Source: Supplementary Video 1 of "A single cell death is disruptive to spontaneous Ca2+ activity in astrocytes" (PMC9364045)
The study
The authors use a focused pulsed 740 nm laser to lyse (photolyse) a chosen cell in a culture of the astrocyte line Ast-1 (ATCC CRL-2541), and measure cytoplasmic calcium in the surrounding cells before and after. They also test where any calcium signal comes from, using drugs and calcium-free medium.

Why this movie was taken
It is the example recording of calcium in one field of view in which cells are lysed at different times; lysed cells are marked with a line. Cells are loaded with the calcium indicator Fluo-4 AM and shown in false colour: warmer colours mean more calcium. No drug is mentioned for this movie. Single panel, 40x objective, 37 °C, no scale bar seen. The printed clock runs from 17h59m24s to 18h12m43s (about 13.3 min, 381 frames); even frame spacing is not stated.

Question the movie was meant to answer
What does calcium in each cell do over time before and after another cell in the field is lysed, and does it change?

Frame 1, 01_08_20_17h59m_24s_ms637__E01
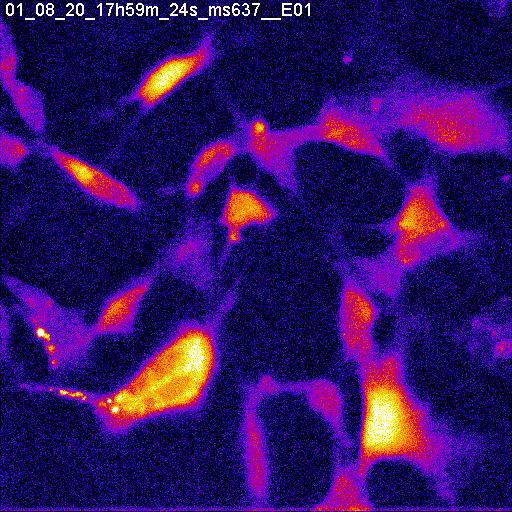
These Ast-1 astrocytes form a sparse network: spindle-shaped and polygonal cell bodies send out thin processes, many of which reach or overlap a neighbour, while bare gaps separate other cells. In astrocytes generally, pumps hold cytosolic calcium near 100 nM by moving it out of the cell or into the endoplasmic reticulum. Transmitters such as ATP can raise it within seconds by driving IP3-mediated release from that store, and entry across the plasma membrane can add to or sustain the rise. Lysing one cell should spill its contents, including ATP, onto its neighbours, and gap junctions could offer a second route where cells touch. The experiment asks whether the survivors respond, and when.

No cell carries a lysis mark yet and the cell bodies look intact, so this serves as the pre-lysis baseline. Fluo-4 signal varies widely: a few somata are very bright, while many neighbours are dim. Some bright cells may have raised calcium, but Fluo-4 is a single-wavelength dye, so uneven loading or cell thickness could produce the same spread; only each cell's change over time will be informative. The bright puncta along two processes at the left are probably dye trapped in vesicles or other organelles rather than cytosolic calcium signals.

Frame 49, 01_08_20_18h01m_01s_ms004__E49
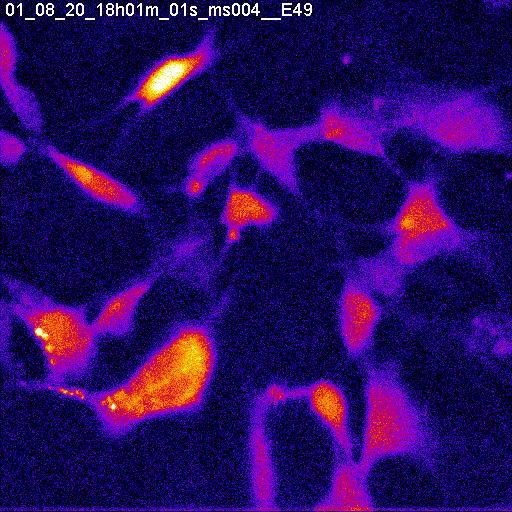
These astrocytes generate their own calcium transients with no lysis mark in view, so the pre-lysis baseline is active rather than quiet, and each cell has its own tempo. The large lower-right cell discharged about every 20–30 s (near 17:59:27, 17:59:45, 18:00:03, 18:00:29 and, more weakly, 18:00:57), and the broad cell at upper right about every 20–28 s. The right-margin cell fired near 17:59:33 and 18:00:23, the left spindle near 17:59:47 and 18:00:49, the small rounded cell near 17:59:39 and 18:01:01, and the slender bottom cell once, near 17:59:53. Cycles of IP3-driven store release and pump-driven recovery probably set these tempos.

The slower cells are not fully independent. Many peaked between 17:59:45 and 18:00:01, and several again from 18:00:45 to 18:01:03. Twice the faint cell in the middle, the left spindle and the cell beyond it rose within about 10 s of one another, so neighbours may excite each other through contacts or a released transmitter.

The central triangular, small spindle and oval cells show no clear transient at all. The large lower-left cell only dims steadily, by about a fifth, which fits heavy loading plus bleaching. The puncta persist while the surrounding cytosol rises and falls, supporting trapped dye. Any lysis effect must be judged against these rhythms.

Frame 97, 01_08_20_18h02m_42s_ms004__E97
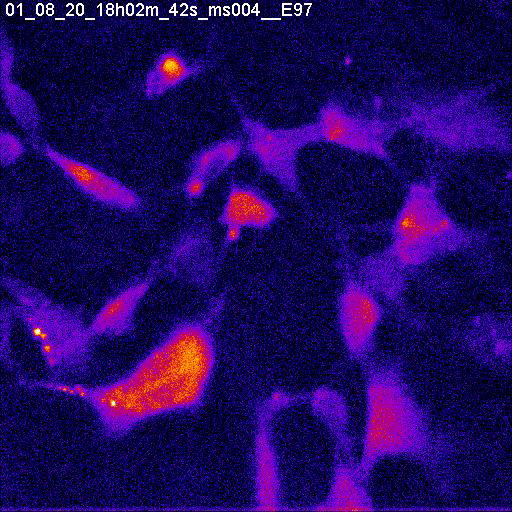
Laser lysis of the upper spindle cell was followed by a shared calcium transient in most surviving astrocytes, far wider than their earlier loosely clustered firing. The cell was still intact when its mark appeared at 18:01:23; by the next image, at 18:01:30, it had lost most of its cytoplasmic Fluo-4 and left a compact bright remnant, probably nucleus and debris with bound dye. By then the left spindle and the two cells just below the victim were already bright. The elongated upper-right and large right-hand cells peaked by 18:01:32–34, and the small spindle, central triangular, oval and puncta-bearing cells by 18:01:34–36. The small rounded cell rose only near 18:01:44, though that could be its own cycle. Most recovered within 10–20 s.

This outward spread fits a released diffusible signal, probably ATP acting on P2Y receptors and IP3-gated stores. One fine process of the victim does approach the neighbours that rose first, so contacts could have helped there. In other Ast-1 cultures, firing the laser into an empty area evoked no response, while cells isolated from the victim still responded (PMC7481337).

The slender bottom and large lower-right cells were already firing at 18:01:23 and fell to baseline by 18:01:30 without joining in; perhaps their IP3 receptors were refractory. The slender cell fired again at 18:02:10. The triangular, small spindle and oval cells, silent before, responded strongly. The large lower-left cell barely changed.

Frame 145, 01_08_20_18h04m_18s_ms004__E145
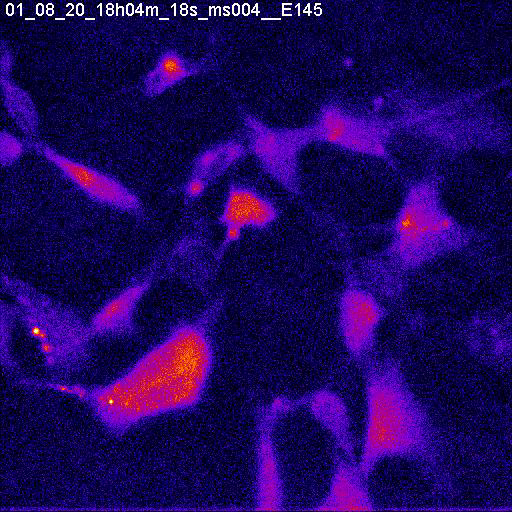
The surviving astrocytes have gone back to scattered calcium activity, but fewer cells now fire and most fire more weakly than before lysis. The slender bottom cell gave the strongest transient of this interval at 18:03:46, with Fluo-4 bright along its length, yet its relative rise was smaller than its peak at 18:02:10. The thin, adjoining cell stayed dim then, after a slight rise in its rounded body near 18:03:26, so this transient did not visibly cross their apparent contact; coupling there may be weak or absent. The left spindle behaved differently: the cell beyond its outer tip peaked near 18:03:12 and the spindle near 18:03:18, the same two that fired together before lysis, so that pair may be coupled. The faint right-margin cell kept a regular beat, near 18:02:32, 18:03:20 and 18:04:06, each peak lower than the last.

There is no new lysis mark and no second shared rise, which suggests that the released signal, probably ATP, has been diluted or broken down by ectonucleotidases. Most other survivors stay near baseline, so the lysis response was brief rather than a sustained calcium overload. Falling spontaneous activity could reflect slowly emptying stores or rundown under imaging. The lysed cell's remnant and the large lower-left cell dim gradually, more likely through bleaching or dye loss than calcium signalling.

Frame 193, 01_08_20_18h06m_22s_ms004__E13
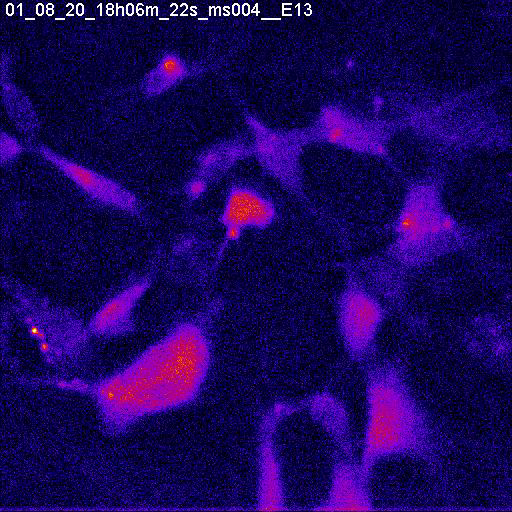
Spontaneous calcium activity in the astrocytes keeps declining, with no new lysis mark and no shared rise. The left spindle was already climbing at 18:04:18, peaked weakly near 18:04:36 and had largely recovered 16 s later. The right-margin cell gave a small beat near 18:04:50 and the puncta-bearing cell a small rise near 18:05:20. Only the slender bottom cell then fired strongly: it rose slowly from about 18:05:14 and was still climbing at 18:05:28, when the recording breaks for about 30 s, and it was back at baseline by 18:05:57. Its neighbour stayed dim, again giving no sign of calcium passing between them. Its transients since the recording began have come at gaps of roughly 80, 55, 95 and at least 100 s, so it has no fixed period; a slow, variable cycle of store refilling and recovery of IP3 receptors from inhibition would fit.

Brief transients could have been missed during the break, where the frame counter restarts. The large lower-left cell keeps fading without pulses, and its punctum dims too, which fits bleaching, dye loss or a slight focus change better than calcium removal. At 18:06:22 the survivors are at or near baseline.

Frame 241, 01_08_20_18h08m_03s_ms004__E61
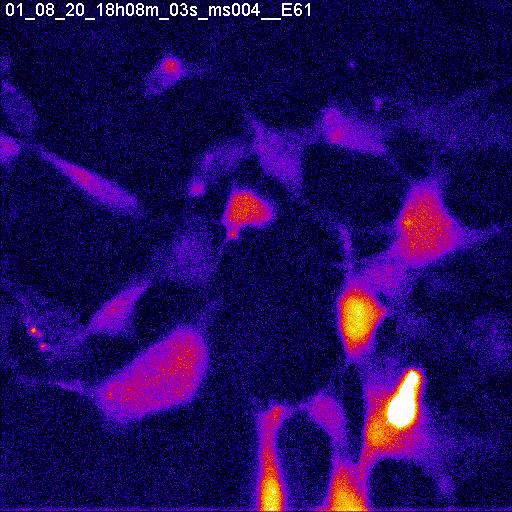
A second laser injury, this time to the large lower-right cell, has just raised calcium in nearby astrocytes. The mark was already on this cell from 18:07:48, while it was still intact and quiet; lysis came between 18:07:56 and 18:08:03, when the recording lost about 5 s, as it did at the first lysis. By 18:08:03 a sharply bounded, Fluo-4-saturated body lies along the mark inside the cell, probably the injured nucleus and nearby cytoplasm flooded with extracellular calcium through the breached membrane, while calcium is raised through the rest of the cell.

The oval cell just above and the cell at the bottom edge are strongly raised, the large right-hand cell and the faint cell between moderately. The left spindle and central triangular cells, which responded last time, are still near baseline. This near-first pattern fits a signal spreading from the victim, probably ATP, although contacts could contribute at this range.

The slender bottom cell had finished a weak transient of its own, which peaked near 18:07:38 and was over by 18:07:54, so its renewed rise at 18:08:03 is probably part of the response. Otherwise the culture had fallen almost silent since 18:05:57, yet these cells still respond, so their stores and receptors had not failed.

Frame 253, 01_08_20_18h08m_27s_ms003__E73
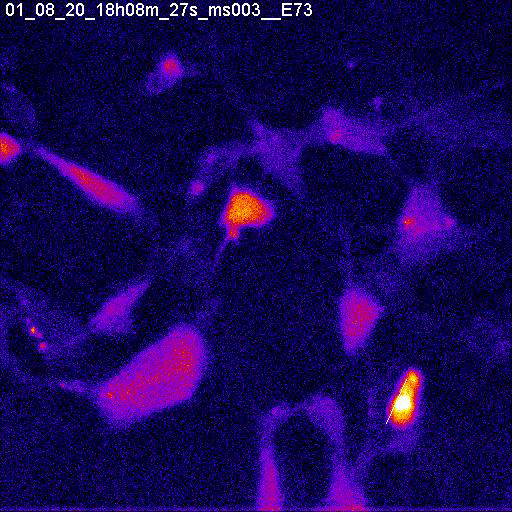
The second lysis has set off a calcium response across much of the culture, spreading outward from the large lower-right cell. This victim lost most of its cytoplasmic Fluo-4 within about 12 s, far below its resting level and so too completely for ordinary recovery: its membrane is open and dye has leaked out. The bright body along the mark is probably its nucleus and debris, holding dye exposed to extracellular calcium.

The oval and large right-hand cells were already raised at 18:08:03. The upper cells joined by 18:08:05–07, and the small spindle and left spindle near 18:08:07; the central triangular cell peaked around 18:08:17, and the left-margin cell last, near 18:08:23. This spread fits diffusing ATP, but the nearer triangular cell peaked after more distant spindles, so receptor levels or IP3 kinetics probably also set latency.

Distance seems to shape strength too. The bottom-edge cell, far from the first victim but close to this one, now rises strongly after barely responding before, while the left-margin and puncta-bearing cells, now farther away, rise less than they did. General rundown could add to the second difference but not the first.

Most responders are recovering by 18:08:27, consistent with pump clearance. The large lower-left cell again barely responds.

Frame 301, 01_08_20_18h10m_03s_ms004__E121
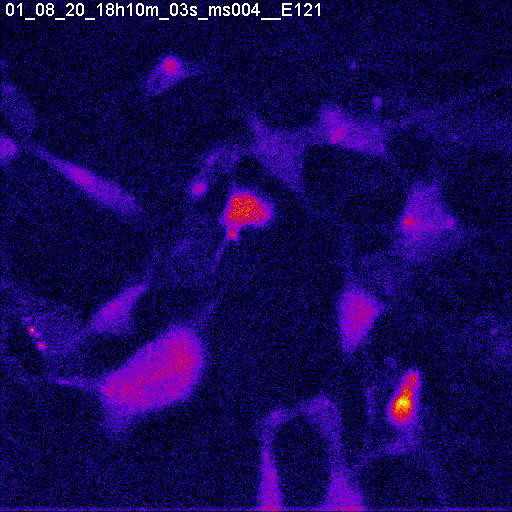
The surviving astrocytes finish clearing the calcium from the second lysis, then stay silent. The left spindle, left-margin and central triangular cells, still raised at 18:08:27, drop close to their later levels by 18:08:43 and then stay nearly flat. This fast fall fits pumping back into the endoplasmic reticulum and out of the cell, without lasting overload or a second wave.

No survivor shows a spontaneous transient through 18:10:03, and images every 2 s would have caught events like the earlier ones. Even the slender bottom cell stays low. This silence need not be an effect of the lysis: spontaneous transients had been thinning out and weakening since before the first lysis, and almost none remained in the two minutes before the second. Partly empty stores, slowly inactivating IP3 or purinergic receptors, or rundown under repeated imaging could all drive such a decline. The strong lysis response showed that the cells could still release calcium when stimulated, so a weaker spontaneous trigger is perhaps likelier than failed stores.

The victim's remnant keeps its compact shape but dims steadily, unlike a cell recovering by pumping. Dye loss from leaky debris, with some bleaching, is more likely.

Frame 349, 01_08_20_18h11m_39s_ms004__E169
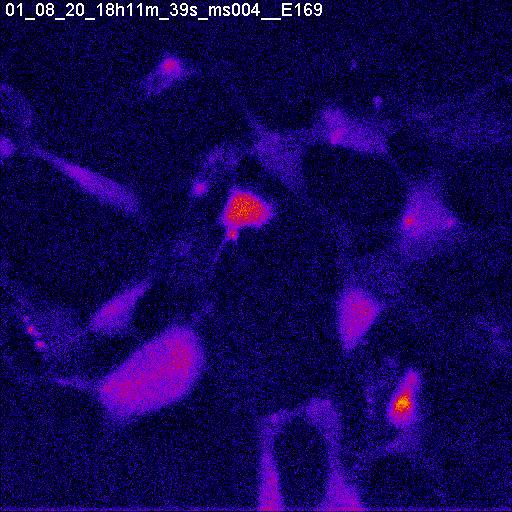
The surviving astrocytes remain silent, with calcium near resting level, no spontaneous transient in any cell and no new lysis mark. The slender bottom cell, the last to keep firing before the second lysis, has shown no peak for about three and a half minutes, longer than any of its earlier gaps. Images every 2 s make missed events unlikely, though fading dye would hide very small ones. Its transients had been shrinking from one to the next since 18:02:10, so this silence continues an earlier decline and is weak evidence for a new drop in excitability caused by the second lysis. Slow store depletion, falling basal IP3 or transmitter release, and light-induced rundown all remain possible.

The survivors keep their shapes and processes and show no late calcium climb, so there is no sign of delayed injury spreading from the victim. Its remnant goes on dimming, and the left spindle and large lower-left cells fade slightly too, which fits bleaching and dye loss better than a further fall in resting calcium. The central triangular cell does not fade with them, so it may retain its dye better or its resting calcium may be creeping up.

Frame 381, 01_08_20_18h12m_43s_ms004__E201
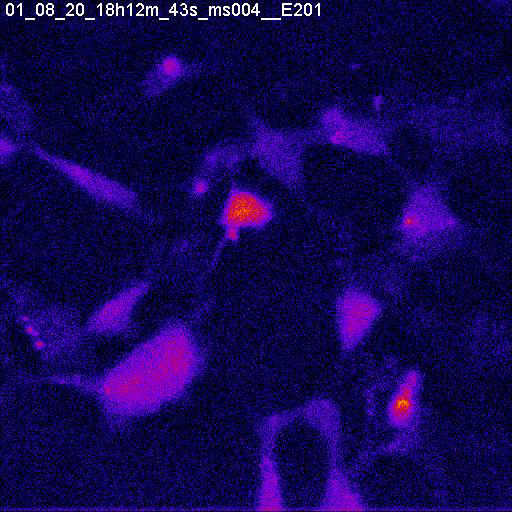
The surviving astrocytes stay at rest to the end of the recording: no cell shows a transient, no new lysis mark appears and Fluo-4 levels hold almost flat. The slender bottom cell has now gone more than four minutes without a spontaneous peak. Because the culture was already falling silent before the second lysis, gradual rundown explains this at least as well as emptied stores or desensitised receptors; without an unlysed, equally illuminated control, the movie cannot separate them.

The survivors keep their shapes and show no late calcium rise, so the spilled contents caused no visible secondary death within this period. The second victim's remnant still holds bright dye and now loses it only slowly, suggesting that what remains is bound or trapped.

Overall, each lysis gave most survivors a brief, recoverable calcium rise that spread outward from the victim and reached cells across bare gaps. ATP remains the probable messenger, but this drug-free movie cannot identify it, or separate store release from calcium entry. In other Ast-1 cultures the response persisted in calcium-free medium, which points to intracellular stores (PMC7481337).

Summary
Astrocytes keep cytosolic calcium low with pumps and raise it briefly, typically through IP3-driven store release, with calcium entry possible. Before lysis (17:59:24–18:01:23), many cells fired spontaneously: the lower-right and upper-right cells about every 20–30 s, others more slowly and in loose clusters among neighbours. Between 18:01:23 and 18:01:30 the upper spindle cell was lysed, leaving a compact remnant. Nearby cells were bright by 18:01:30, most farther ones by 18:01:32–36, and most recovered within 10–20 s. Spontaneous firing then thinned and weakened, leaving chiefly the slender bottom cell (18:02:10, 18:03:46, about 18:05:28, 18:07:38).

Between 18:07:56 and 18:08:03 the large lower-right cell was lysed. Nearby cells were raised by 18:08:03, others by 18:08:07, the central triangular cell peaked near 18:08:17 and the left-margin cell near 18:08:23; most were low by 18:08:43. No transient followed through 18:12:43. Outward spread across cell-free gaps suggests a diffusible messenger, probably ATP, although fine contacts cannot be excluded. Survivors kept their shapes, while general dimming probably reflects bleaching and dye loss.

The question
Yes: calcium changes after lysis, and the movie answers this clearly for the short term. Before the first lysis, cells fire at their own tempos, with some grouping among neighbours. After each lysis, most survivors rise within seconds, nearer cells generally first, and recover within tens of seconds. The second response arose from a nearly silent culture, so coincidence is unlikely. Not every cell responds: the large lower-left cell barely changes, and two cells already firing at the first lysis did not join that response.

Exact latencies remain uncertain because the recording loses about 5 s at each lysis (7 s between images instead of 2 s). No laser-only control is shown here; in other Ast-1 cultures, firing the laser into an empty area evoked no response (PMC7481337). The messenger and calcium source are not tested in this movie.

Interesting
1. Spontaneous transients fall from about 15 per minute across the field before the first lysis to about 1 per minute before the second and none after, yet most cells still respond to the second lysis. The trigger for spontaneous firing may fade while stores stay usable. Confidence in the decline is high, in the cause low, because imaging alone could do it. Compare unlysed, equally illuminated fields, and challenge silent cells with ATP.

2. The triangular, small spindle and oval cells never clearly fire on their own but respond strongly to both lyses, whereas the large lower-left cell barely responds to either, and the triangular cell lags more distant spindles in the second. Cells may differ in purinergic receptors, store content or IP3 kinetics. Confidence in the pattern is fairly high, in the cause low, because heavy dye loading could mask a rise in the lower-left cell. Apply uniform ATP with a ratiometric indicator, then stain for receptors.

3. The bottom-edge cell barely responds to the distant first lysis but strongly to the nearby second, while left-margin and puncta-bearing cells do the reverse. A diluting messenger would explain this. Confidence is moderate, since rundown also lowers second responses. Lyse cells at graded distances in random order, with and without apyrase.

4. The central triangular cell remains bright to 18:12:43 while most survivors fade. It may retain dye better, or a slow rise in resting calcium may offset bleaching, perhaps as early stress. Confidence in the difference is fairly high, in the cause low. Use ratiometric calcium imaging and a viability dye, and follow the cell for hours.

